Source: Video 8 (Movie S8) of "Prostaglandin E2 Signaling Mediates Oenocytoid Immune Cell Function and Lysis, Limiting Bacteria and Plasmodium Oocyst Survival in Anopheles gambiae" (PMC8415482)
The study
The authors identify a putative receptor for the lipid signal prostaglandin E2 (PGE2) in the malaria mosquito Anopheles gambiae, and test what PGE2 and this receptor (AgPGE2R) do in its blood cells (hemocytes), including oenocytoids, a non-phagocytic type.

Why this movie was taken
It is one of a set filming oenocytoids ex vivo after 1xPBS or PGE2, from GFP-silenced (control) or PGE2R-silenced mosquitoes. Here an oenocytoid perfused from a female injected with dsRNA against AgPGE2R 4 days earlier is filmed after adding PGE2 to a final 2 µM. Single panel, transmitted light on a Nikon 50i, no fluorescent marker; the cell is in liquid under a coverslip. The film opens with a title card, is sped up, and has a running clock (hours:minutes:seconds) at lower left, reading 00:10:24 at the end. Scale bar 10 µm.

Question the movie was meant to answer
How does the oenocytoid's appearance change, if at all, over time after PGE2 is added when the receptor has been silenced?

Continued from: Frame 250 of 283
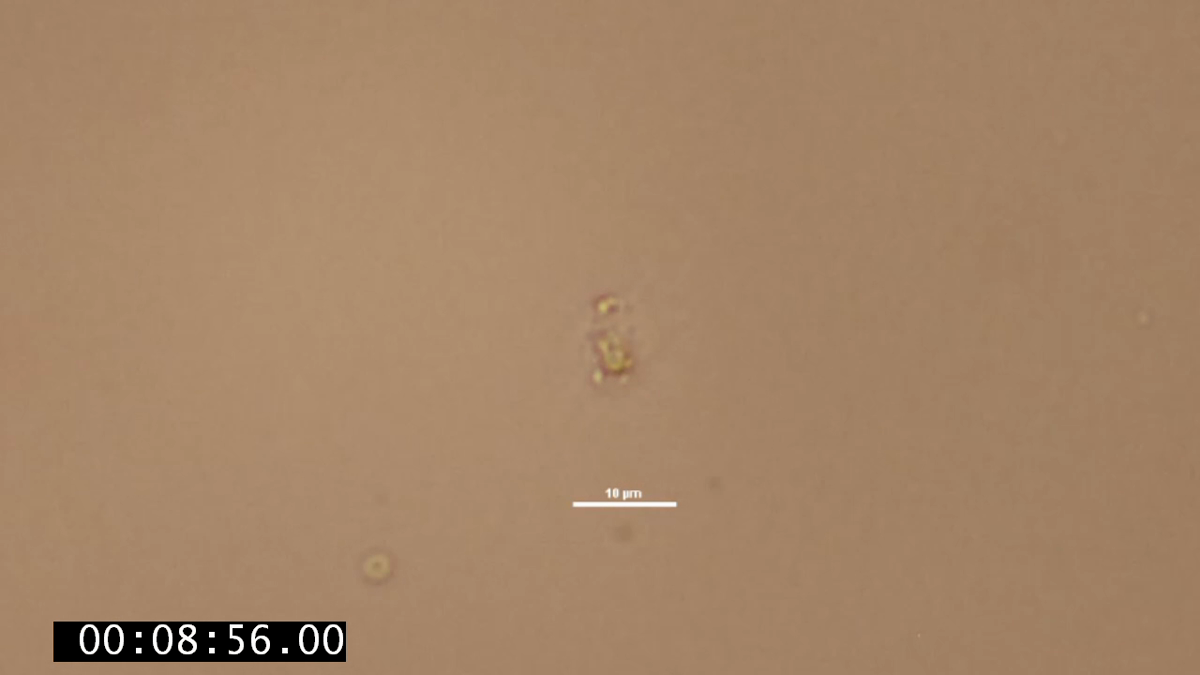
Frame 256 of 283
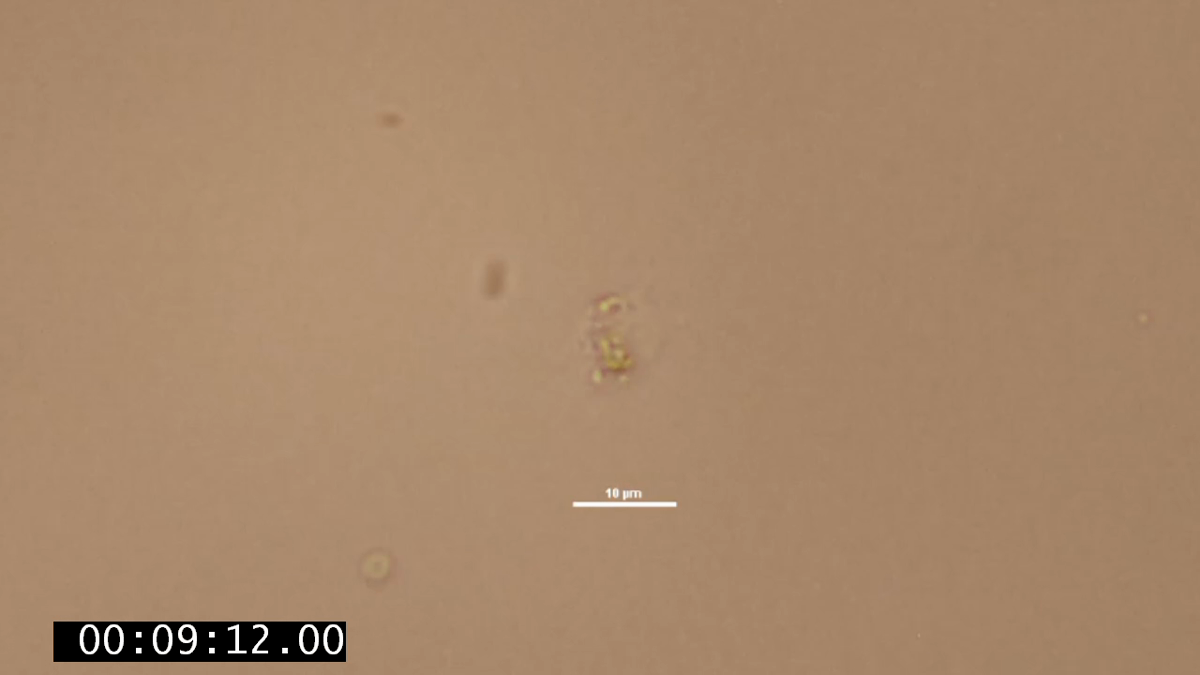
The oenocytoid remnant did not visibly progress in these 16 seconds (8 min 56 s to 9 min 12 s), and it appears firmly anchored. Its uppermost group and main lower clump keep their places, with the paler gap between them, and the peripheral cytoplasm stays almost as pale as the medium. The uppermost group looks more like an arc, but the separate particle also softens, so focus could explain that.

An elongated particle, with a smaller one behind it, travels through the fluid towards the cell at roughly 3 to 4 µm per second. Their similar heading suggests flow under the coverslip, although motile bacteria are possible; their direction rules them out as contents just released by this cell. If the flow reaches the cell's depth, the unmoved clumps must be held by residual cytoskeleton or membrane and adhesion to the glass. Such flow could also carry away leaked soluble protein unseen, so the absence of a cloud is weak evidence against leakage. The cause of the density loss remains open.

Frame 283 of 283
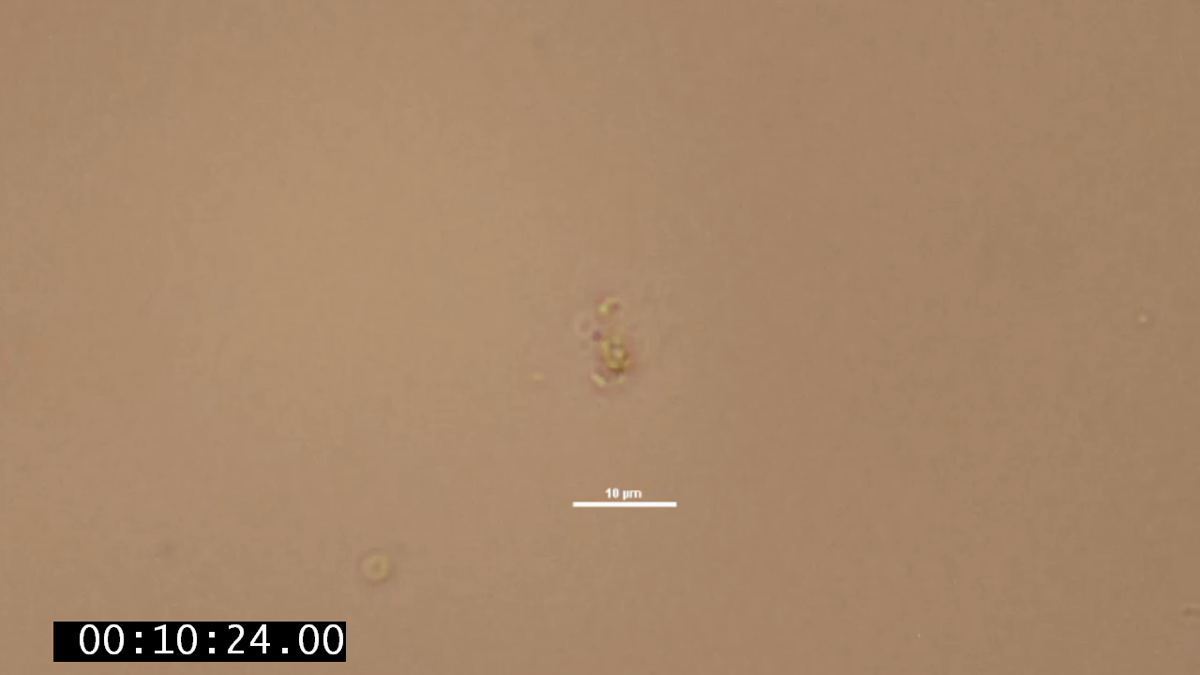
The oenocytoid ends the recording as a persistent, low-density remnant, with no late swelling, burst or recovery by 10 min 24 s. Its column is still 8 to 9 µm long and its main clumps keep their places, although the small body at the lower edge lengthens and tilts late on. A dip in contrast near 9 min 38 s also blurs the separate particle and reverses, so it is focus. From about 9 min 50 s faint rounded outlines appear beside the gap, and a small dark body there becomes distinct by about 10 min 10 s. Residual vesicles coming into focus are likelier than new structures, so the gap I described is not empty. A bright speck passing nearby arrives from the fluid and does not show release.

Over the whole film, this cell lost its rim and most peripheral contrast in two steps, about 1 to 2 min and 3.5 to 5 min, while it lengthened slightly and its end bodies moved from about 4 to 7 µm apart. Dilution with gradual leakage remains the best guess. Silencing did not keep this cell unchanged. In the companion films, a GFP-silenced cell in PGE2 also lost much of its rim and left clumps, a GFP-silenced cell in PBS stayed intact, and a receptor-silenced cell in PBS swelled and faded later. Ex vivo deterioration is therefore a serious alternative to residual signalling.

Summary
Oenocytoids are non-phagocytic hemocytes that, in other insects, store prophenoloxidase and release it largely by rupturing. In the moth Spodoptera, PGE2 triggers this through a receptor in oenocytoids, and an ion cotransporter, NKCC1, is needed (PMC7912528). If AgPGE2R carries the signal in Anopheles, silencing it should blunt any response.

This cell began as an intact, rounded oenocytoid of about 7 by 8 µm, with a nearly continuous rim and refractile bodies packed inside, and was stable to 48 s. It then changed in two steps. Between about 1 and 2 min, the rim on one flank lost nearly half its darkness and the cell lengthened slightly, its outer edge going from about 8.9 to 9.6 µm. It paused, with a lobed flank, until about 3.5 min. By 5 min, that rim and the nearby peripheral cytoplasm had faded almost to the paleness of the medium, leaving an irregular column of refractile bodies. Its end bodies separated steadily, from about 4.2 µm at the start to 7 µm. The remnant then changed slowly, staying anchored to 10 min 24 s. I saw mild lengthening but no sudden burst or expelled cloud. Dilution with gradual leakage of cytoplasm is my best guess, though flattening is possible.

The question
The oenocytoid changed substantially after PGE2 despite receptor silencing: it lost its rim and most peripheral contrast but kept many refractile bodies. Frame 67 (48 s) shows the intact cell, frame 103 (2 min 24 s) the weakening rim, frame 160 (4 min 56 s) the faded cell, and frames 222 and 283 the lasting, clumped remnant. Frames with similar focus on the separate particle show the same loss, so focus alone is unlikely.

The movie answers the descriptive question clearly for this one cell. It answers only partly what silencing does. A GFP-silenced oenocytoid in PGE2 (Movie S6) broke up in a similar way, losing much of its rim by about 3 min, while one in PBS (Movie S5) kept a strong, round rim for 10 min. Those two fit a PGE2 effect. But the receptor-silenced oenocytoid in PBS (Movie S7) also swelled, from about 8 to 9 µm, and faded by 8 to 10 min. Deterioration outside the body can therefore produce at least part of this change without added PGE2. Here the fading came earlier than in S7 and perhaps a little later than in S6, which single cells cannot make meaningful. This film by itself does not demonstrate protection by silencing, nor does it disprove AgPGE2R's role; replicate cells are needed.

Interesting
First, the cell lost contrast while lengthening only slightly, with no explosive burst. Its membrane may have become permeable, letting water in and soluble protein out, possibly including prophenoloxidase. I am confident that the optical change is real, moderately sure of the lengthening, but unsure of leakage. A membrane-impermeant DNA dye, a preloaded cytosolic dye and prophenoloxidase staining, with z-stacks to exclude flattening, would test it.

Second, the refractile bodies moved apart by about 3 µm yet stayed anchored after the surrounding cytoplasm faded, while specks flowed past at about 3 to 4 µm per second. Residual cytoskeleton, membrane or adhesion to the glass may hold them. I am confident that they persist and separate, but not of their identity or anchor. Lipid, membrane, nuclear and actin stains, plus controlled gentle flow, would help.

Third, rim loss came in two steps with a pause of more than a minute between them. This could reflect early water entry followed by membrane failure, or simply uneven fading around the cell. I have low confidence from one cell with an unknown PGE2 delay. Timed calcium and permeability imaging in many cells, with PBS controls in both silenced groups and measured knockdown, would test it.

